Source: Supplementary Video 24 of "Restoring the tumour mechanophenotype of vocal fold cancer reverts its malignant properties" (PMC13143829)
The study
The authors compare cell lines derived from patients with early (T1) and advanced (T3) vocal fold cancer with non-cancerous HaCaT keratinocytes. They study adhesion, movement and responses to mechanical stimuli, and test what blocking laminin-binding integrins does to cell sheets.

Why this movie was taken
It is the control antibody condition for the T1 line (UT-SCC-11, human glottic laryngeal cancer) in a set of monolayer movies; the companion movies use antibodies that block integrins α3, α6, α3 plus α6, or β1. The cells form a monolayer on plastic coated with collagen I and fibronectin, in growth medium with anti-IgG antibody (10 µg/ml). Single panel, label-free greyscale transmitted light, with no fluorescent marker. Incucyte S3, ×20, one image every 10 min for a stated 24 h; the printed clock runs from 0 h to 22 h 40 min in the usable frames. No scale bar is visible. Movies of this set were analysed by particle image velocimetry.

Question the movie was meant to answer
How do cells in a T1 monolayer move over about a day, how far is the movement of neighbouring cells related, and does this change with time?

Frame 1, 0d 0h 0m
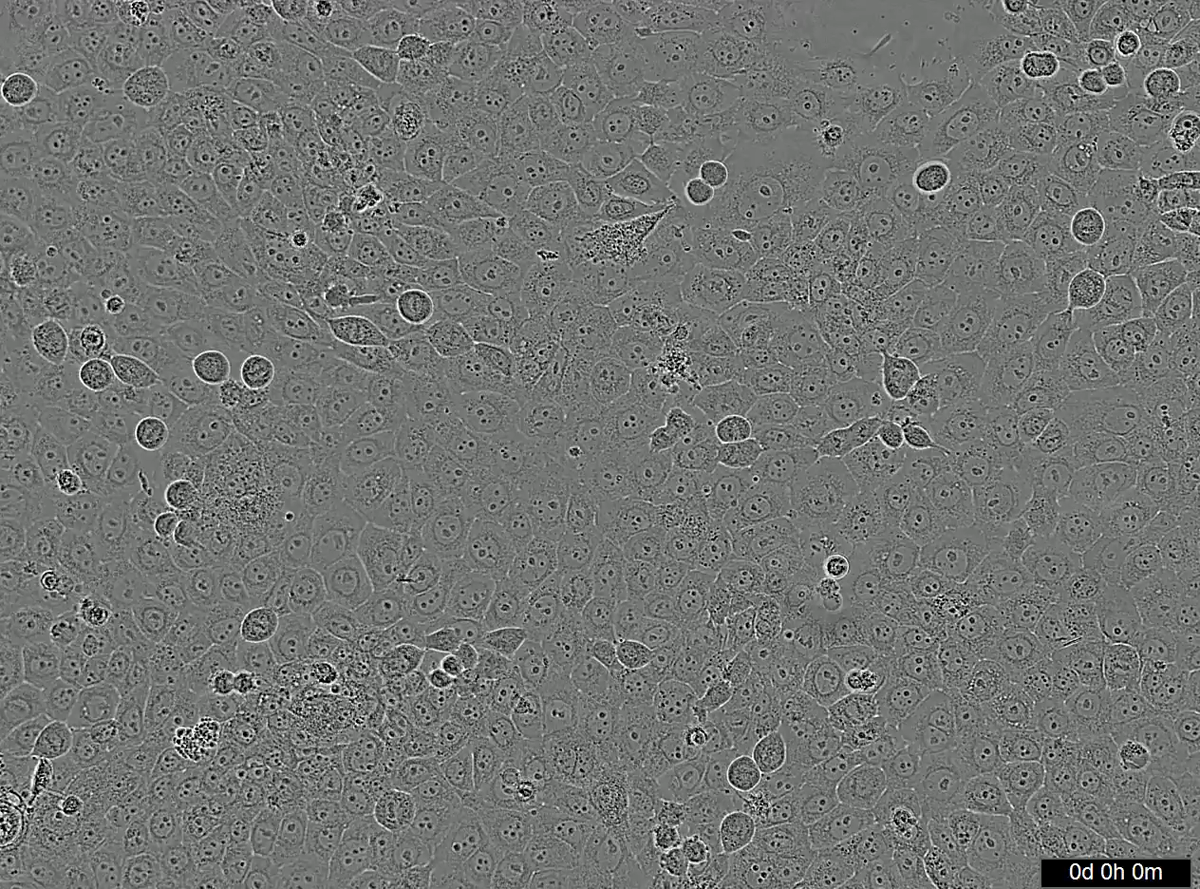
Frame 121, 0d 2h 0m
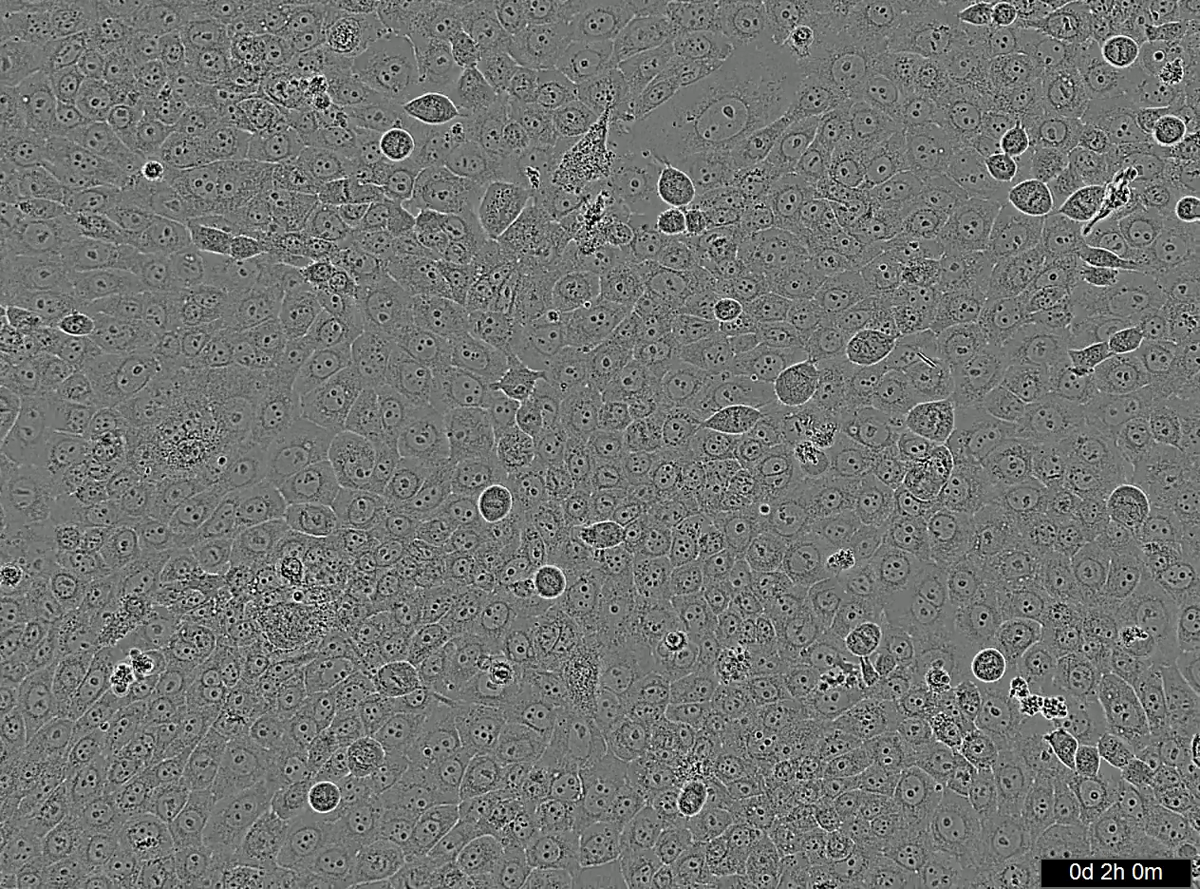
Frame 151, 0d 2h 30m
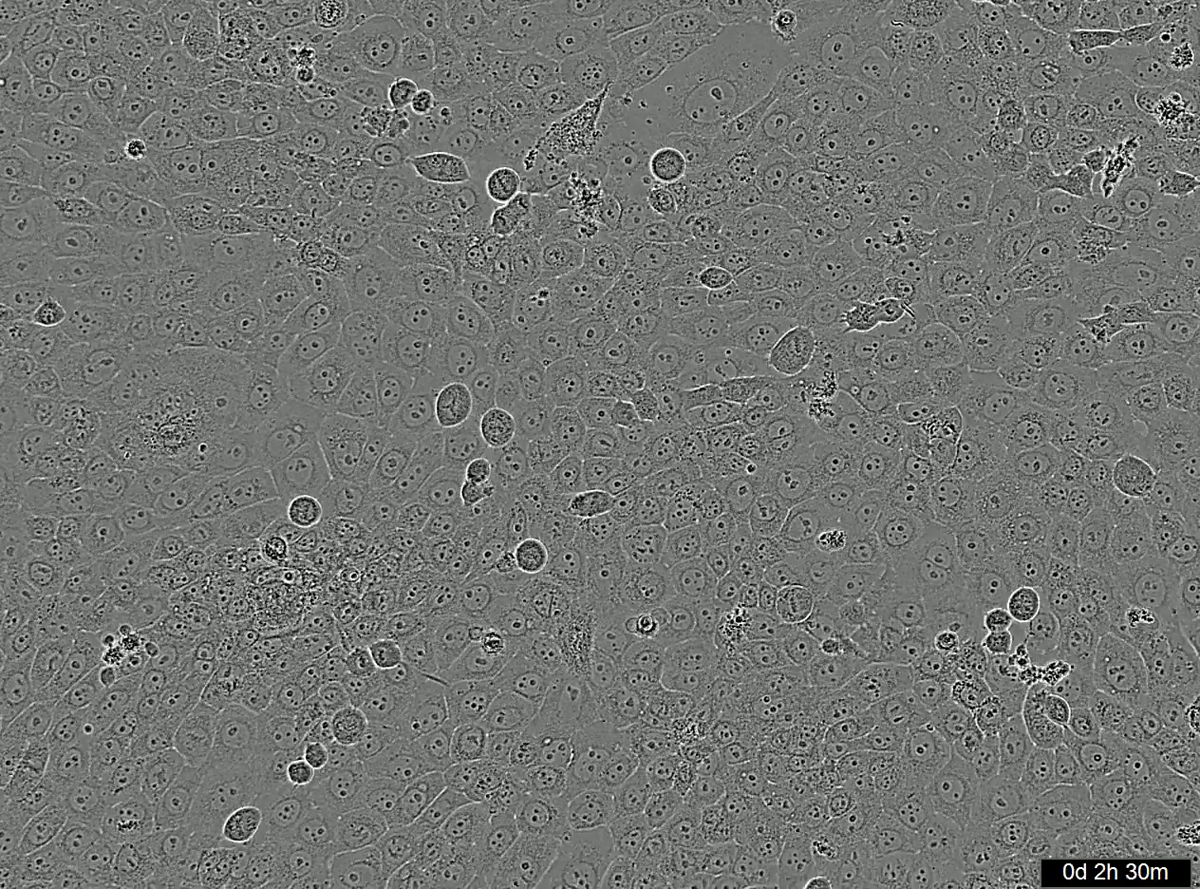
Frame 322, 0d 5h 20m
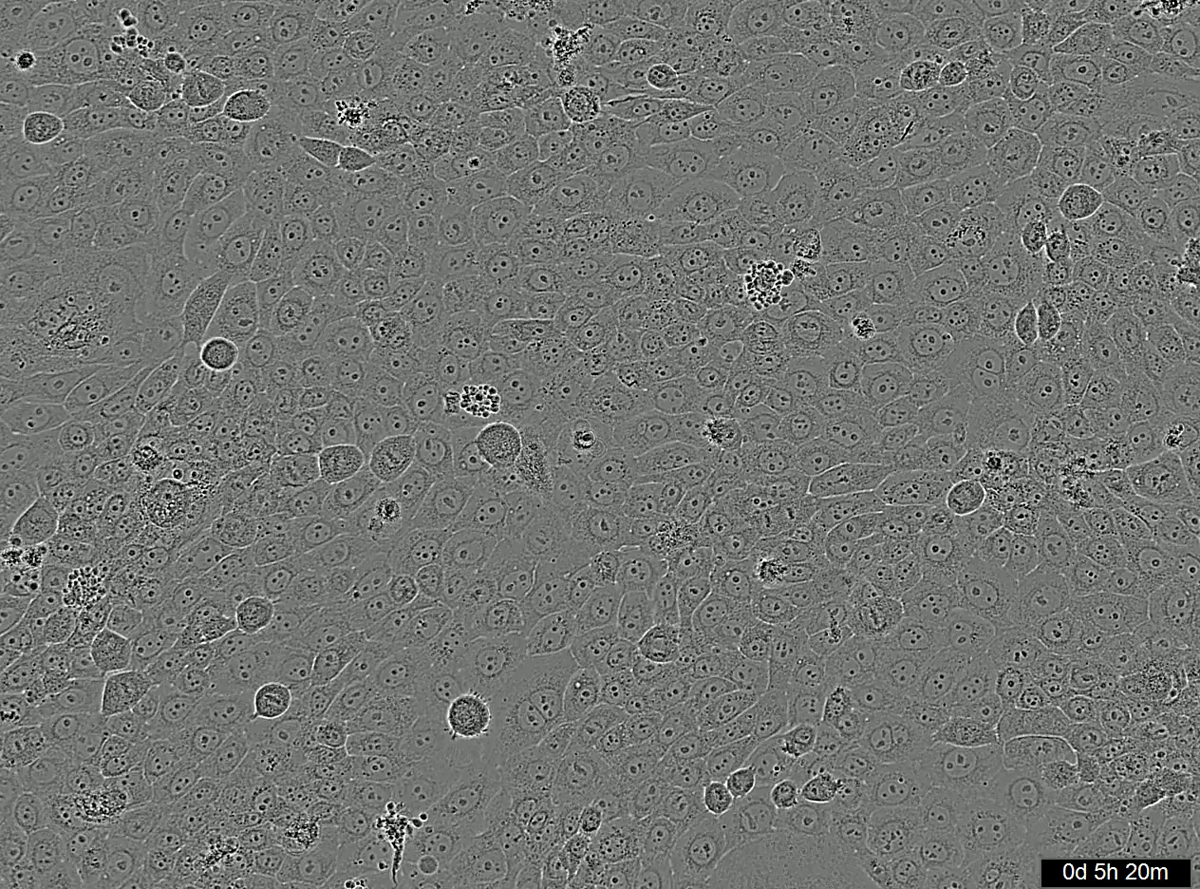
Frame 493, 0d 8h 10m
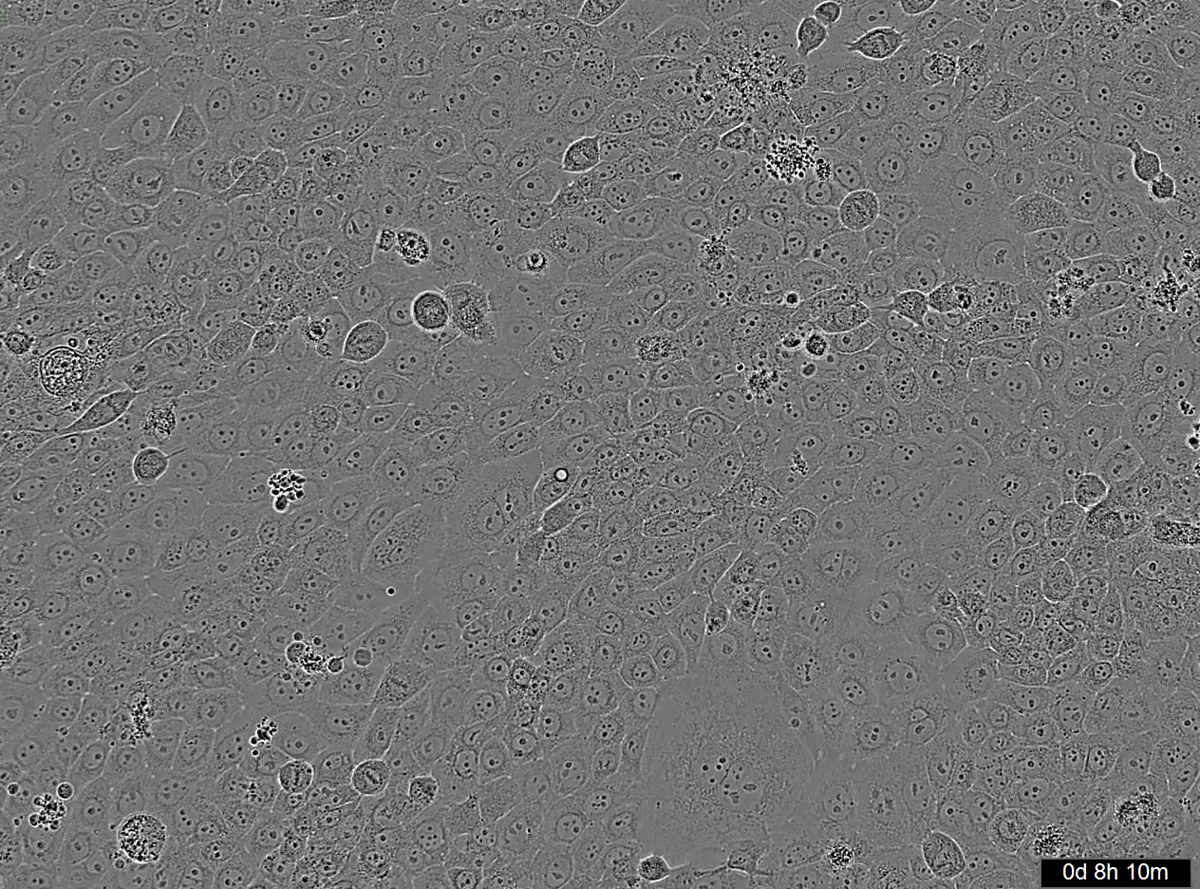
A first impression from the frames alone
Confluent T1 sheet streams for over 22 h without jamming, and its headings converge with time. Seen: landmarks keep moving about one to one and a half cell widths per hour to the end. The early left-right fan of headings narrows, and the shared heading then turns from up to up-left. Known: many confluent epithelia slow and jam as they crowd. Here divisions and debris accumulate, yet the flow does not slow and becomes better aligned. No free edge is in view, so what sets the direction lies outside the field or is a spontaneous symmetry break. Inference: traction is shared through remodelling junctions, but neither traction nor junctions are visible.

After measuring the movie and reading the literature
Early cancer cell sheet keeps streaming without jamming
In 3 of 3 wells examined, sheets of early-stage vocal fold cancer cells kept flowing as one body for almost a day while the one well of normal skin-type cells came to rest, as the source paper already reports; the narrowing fan of headings was seen in only 1 of the 3.

The first reader saw a confluent T1 cancer sheet that streams for almost a day, with converging headings. Both are in the pixels of this one well. Median speed goes from about 9 to 11.5 px per 10 min, near one cell width per hour. Early on the left heads up-left and the right straight up, 47 degrees apart; by 9-12 h the difference is -5 degrees and polar order has risen from 0.93 to 0.98.

Several tests could not be run: replicate control wells, whole-well imaging, cell counts, traction. The main field also has no mark on the plastic. Two sister wells do, and their marks stay put apart from one step at 12 h, seen in flow measurements of all five movies. So drift is unlikely, though excluded only indirectly. The step probably makes the 12-14 h bump in the paper's HaCaT curves.

The same measurement finds jamming where expected: the HaCaT well slows from 7.8 to below 1 px per 10 min and loses alignment. T3 is disordered, with poor vector quality. All three T1 wells keep streaming, but the alpha3-blocked one slows from 10-11.7 to 8.5, so strictly constant speed holds in two of three. The narrowing fan appears in one of three: alpha3 opens to 46 degrees, then partly recovers; beta1 fluctuates, although its polar order rises modestly. In the main well the correlation length of fluctuations falls.

The likeliest reading is one field of a flocking sheet larger than the view. The sheet shifted by about 1,400 px, so the field was refilled with new cells. Whether headings converged by turning or by replacement is unresolved: packets that stayed for the first 10 h turned 7 degrees against 21 at their starting points, but four other packet tests show no such difference or the reverse. The early fan is a sideways stretch of 4-6% per hour with net expansion for about 10 h, so flow 'despite crowding' is not established. Traction sharing and junction remodelling are untested.

The source paper already reports the main point: constant T1 velocity, field-wide alignment, 'bird flocking', HaCaT jamming, with this condition in Fig. 3f and Extended Data Fig. 4e. PMC12866692 describes persistent flocking in vocal fold cancer lines; PMC11023523 and PMC6131553 show system-wide ordering in edge-free HaCaT sheets. What remains is one well's narrowing fan, unreported in the passages read and not repeated in two treated wells. Low interest.

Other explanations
(1) Stage drift: about 3%. Marks in 2 of 2 marked sister wells stay put apart from one 12-h step, which is opposite to the main flow; but the main well has no mark. (2) Medium flow carrying loose debris: under 2%; nuclei, nucleoli and cell outlines themselves move. (3) Well-scale swirl or edge-directed flow sets the direction: about 40%, compatible with the main explanation, not testable from one field; a rigid swirl alone is disfavoured early by the stretch and positive divergence. (4) Sheet-wide time-dependent polar ordering (vortex-antivortex coarsening): about 25%; beta1 is weakly for it, alpha3 against, both treated. (5) Flow persists because this field is not crowding: open. Divergence is positive for about 10 h and cell density was not counted, so 'despite crowding' is not shown.

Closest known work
Nearest: PMC13143829 (source; opened, figures viewed): same well; reports non-slowing aligned T1 flow; does not describe the fan or turn. PMC12866692 (opened): T1 and T3 vocal fold cancer monolayers, persistent flocking, increased by EGF, with order parameter and neighbour exchange; same claim, no field-level heading fan in the passages read. PMC11023523 (opened): HaCaT sheets gain system-wide polar order within 10 h of serum by vortex-antivortex annihilation; same kind of rising alignment, different line, serum-triggered, whole wells imaged. PMC6131553 (opened): edge-free HaCaT sheets coordinated over millimetres after serum. PMC9371707 (abstract only, not opened): keratinocyte sheet displacement on exit from quiescence. Left as new: only one well's narrowing fan, not repeated in 2 other T1 wells.

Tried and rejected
Fixed-pattern phase correlation in the main movie: only the flow peak at short lags; the same test finds a zero-shift peak in beta1 and HaCaT. Temporal mean/median search for marks in the main well: none; clear in two companions. Per-image mark tracking poor, replaced by chunk medians. Packet tracing to separate turning from replacement: inconclusive, 1 of 5 clearly for replacement. Two scripts gave no output or failed and were rerun. Density viewed in three crops, not counted. Neighbour exchange, claimed absent by the paper, not tested. My speeds match Fig. 3f for IgG and alpha3 at about 10 um/h per px/10 min, but beta1 is lower here (about 7.6 px/10 min) than its plotted 97-117; unresolved. That ratio implies about 1.67 um/px, large for a x20 field; with no scale bar I draw no conclusion.

